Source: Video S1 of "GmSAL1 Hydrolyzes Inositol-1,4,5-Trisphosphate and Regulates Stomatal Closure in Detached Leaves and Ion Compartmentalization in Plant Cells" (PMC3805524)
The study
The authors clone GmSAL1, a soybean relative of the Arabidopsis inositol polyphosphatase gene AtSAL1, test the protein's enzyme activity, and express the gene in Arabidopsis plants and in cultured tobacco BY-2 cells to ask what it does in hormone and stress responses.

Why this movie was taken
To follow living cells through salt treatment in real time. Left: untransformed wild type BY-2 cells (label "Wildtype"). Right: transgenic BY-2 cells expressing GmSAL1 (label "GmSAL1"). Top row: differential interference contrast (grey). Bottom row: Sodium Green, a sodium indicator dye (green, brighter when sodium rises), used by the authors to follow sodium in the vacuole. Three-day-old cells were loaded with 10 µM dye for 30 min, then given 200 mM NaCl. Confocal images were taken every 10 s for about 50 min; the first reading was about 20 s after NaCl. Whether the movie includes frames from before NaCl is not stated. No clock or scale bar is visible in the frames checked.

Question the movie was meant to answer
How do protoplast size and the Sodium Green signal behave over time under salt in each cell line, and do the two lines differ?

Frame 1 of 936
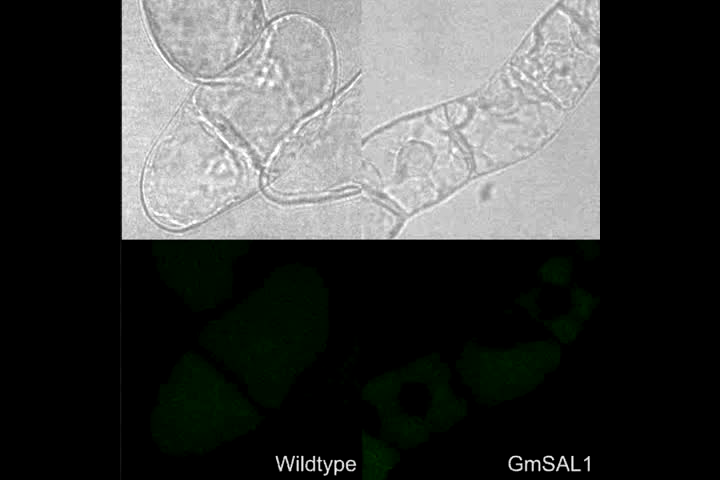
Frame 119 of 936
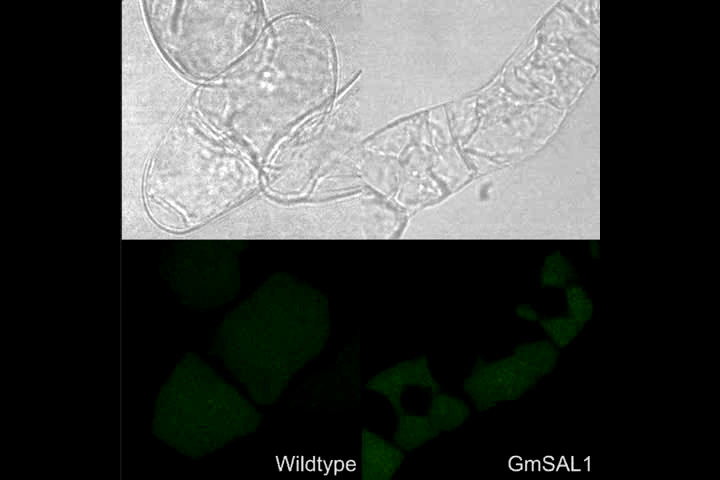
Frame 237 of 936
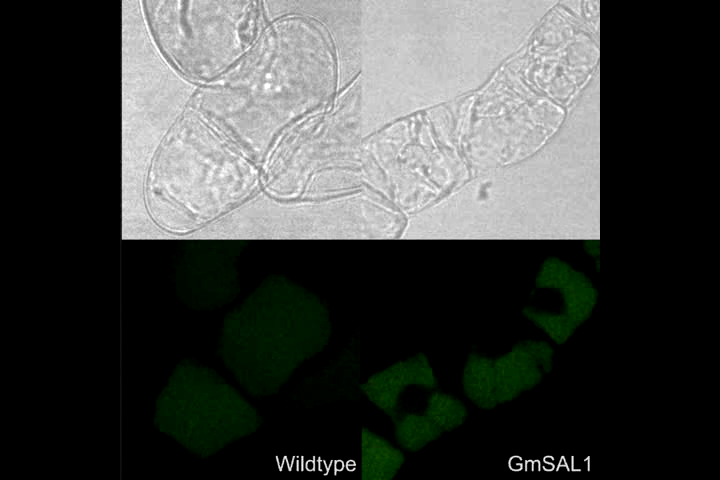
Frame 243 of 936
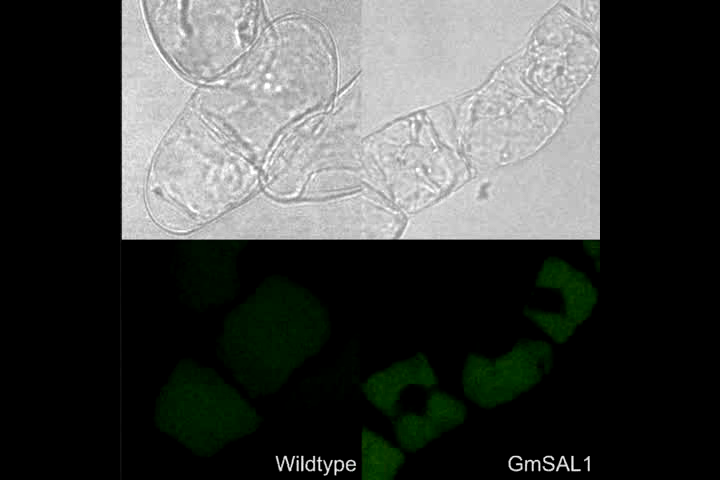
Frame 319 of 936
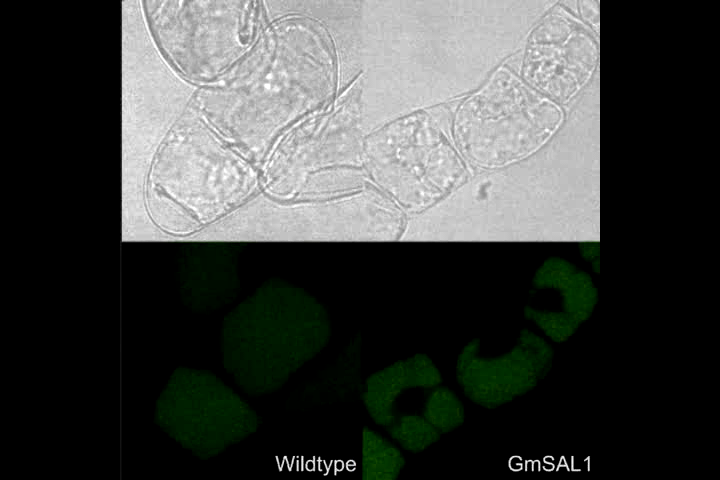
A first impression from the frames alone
Sodium Green reports almost only the vacuole, where pH could mimic sodium. Seen: the probable nuclear regions, strands and cell margins stay dark throughout, with no transient cytoplasmic brightening at this display level, so cytosolic sodium is effectively unmeasured. Known: Sodium Green carries dichlorofluorescein fluorophores, which brighten as an acidic compartment becomes less acidic, and Na+/H+ exchange would remove protons from the vacuole as sodium enters. Inference: part of the roughly threefold GmSAL1 rise could report vacuolar alkalinisation, or ester dye still being cleaved or trapped, instead of sodium concentration itself. That would still be consistent with exchange but changes what the brightness difference means.

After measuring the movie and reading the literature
Vacuole-only sodium dye signal; pH probably minor
In three of three measurable GmSAL1 cells the sodium dye shows only in the vacuole, partly because dim light was cut to black, and although neither pH nor dye build-up was controlled, standard dye chemistry makes pH alone an unlikely cause of the nearly threefold rise.

No test that could separate sodium from pH or dye supply exists for this movie: there is no pH probe, calibration, KCl or mannitol dye control, or unsalted time course. The cause of the brightening is therefore inferred.

What is seen: in 3 of 3 fully framed GmSAL1 cells, the nucleus or the cytoplasm beside it stays below one grey level in all 468 stored frames while the neighbouring vacuole climbs from about 17 to 42-57. DIC identifies the dark areas. No wild type cell shows a nucleus in section, so the first reader's 'all cells' is too broad. Background is exactly zero: dim light was cut to black, and cytosolic sodium is unmeasured rather than low.

Vacuoles brighten 2.7 to 3.0-fold in 3 of 3 GmSAL1 cells; three measurable wild type cells give 2.06, 1.99 and 1.13. A hidden offset of ten levels would leave GmSAL1 near 2.1-2.3. After estimated volume correction, two bright wild type cells end at 1.1-1.3 and two GmSAL1 cells at 3.4-5.2. Shrinkage thus explains most of the final wild type rise but not GmSAL1.

Some measurements cut against a purely sodium, line-specific reading. Until about frame 121 the lines rise almost alike, 1.7-1.8 against 1.4-1.6, before wild type has shrunk much. That fits a shared process such as dye cleavage, or sodium entry in both. One wild type edge cell also emerges from black.

pH is a weak main cause. With a remembered, unverified pKa of 4.6-5, full alkalinisation from pH 5.5 brightens the dye only 1.1-1.3-fold; 2.7-fold needs a start below pH 4.4-4.8. Tobacco-relative vacuoles measured 5.6-6.75 across NHX1 changes. A pKa of 6 would reopen the question.

Dye build-up is the stronger rival. Loading was short and no wash is described. Fig 7 argues against it: dye added after salt still separates the lines, unsalted lines look alike, and IP3 removes the difference. Salt-dependent dye uptake remains possible.

The paper plots the rise (Fig 8) and reads intensity as sodium, without these caveats in the text read. Figs 6 and 7 and the File S1 text add no pH or dye-supply control. The nearest opened paper is PMC4203143, on NHX1 and vacuolar pH; PMC11825299 states the volume and dye-amount caveat generally. Only its application here is new.

Verdict: observation confirmed for GmSAL1 cells only; the caveat is legitimate but generic, and its pH half is quantitatively weak.

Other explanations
R1. Continued ester cleavage or delivery of dye to vacuoles, greater in GmSAL1 (about 27% as a major contributor). For: 30 min loading, no wash described in the methods read, no unsalted time course; rise from the first frames, common to both lines early; volume-corrected signal climbs 3.4-5.2x in 2 GmSAL1 cells. Against: in Fig 7 dye is added after salt and the line difference remains, depends on salt and is removed by IP3. Salt-dependent dye uptake is untested.
R2. Vacuolar alkalinisation as main cause (about 8%); a 10-30% contribution is plausible. For: Na+/H+ exchange; NaCl raises NHX1-dependent vacuolar H+ efflux in N. benthamiana. Against: titration limit, which rests on an unverified pKa.
R3. Shrinkage concentrating dye: fits most of the final rise in 2 bright WT cells (residual 1.14, 1.33), but not their early peak (1.4-1.5 at frames 121-161, before most shrinkage) and not GmSAL1.
R4. Instrument gain or encoder: few-per-cent shared fluctuations (r 0.51 between panels, 0.35-0.39 with transmitted light) and brief transmitted-light dips of about 10-15%. A detector gain difference between recordings cannot be excluded.
R5. Clipped black level inflating folds: seen, size unknown.
R6. Cells moving into the focal plane: likely in the upper GmSAL1 cell (area doubles), the far-upper one and WT right cell.

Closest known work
Nearest: PMC4203143 (opened). NHX1 overexpression raises N. benthamiana vacuolar pH 6.36 to 6.75, silencing lowers it 6.24 to 5.61, and NaCl increases NHX1-dependent vacuolar H+ efflux. Same: the exchange-driven pH change invoked here. Differs: leaf epidermis, Oregon Green, no GmSAL1, no Sodium Green.
PMC3805524 (source, opened): same signal, read as Na+, pH untested.
PMC11825299 (opened in passages): states that intensity Na+ imaging suffers when dye concentration or cell volume changes and that lifetime avoids this. Same: volume and dye-amount caveat. Differs: neurons, ING-2.
PMC4844347 (passages): nhx1nhx2 vacuoles more acidic, reviewed.
PMC4335180 (passages): CoroNa Green in wheat roots, intensity-based, no match for pH sensitivity.
PMC9960406 (passages): salt-induced cytosolic, not vacuolar, pH.
PMC5045488 (passages): other Na+ dyes, no Sodium Green pH value.
What is left as new: only the application of these known caveats to the GmSAL1 movie, plus its clipped floor and volume correction.

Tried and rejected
Nuclear or cytoplasmic transient: none above the clipped floor in 3 of 3 GmSAL1 cells, 468 stored frames; not testable in WT. An earlier disc on the left nucleus slipped off target and was replaced. First segmentation broke multi-lobed vacuoles; discarded. Shrinkage as cause: rejected for GmSAL1, adequate for most of the final but not the early WT rise. Instrument drift: small shared fluctuations only. Searches for Sodium Green pH data found none. Pixels cannot separate Na+, pH and dye amount.

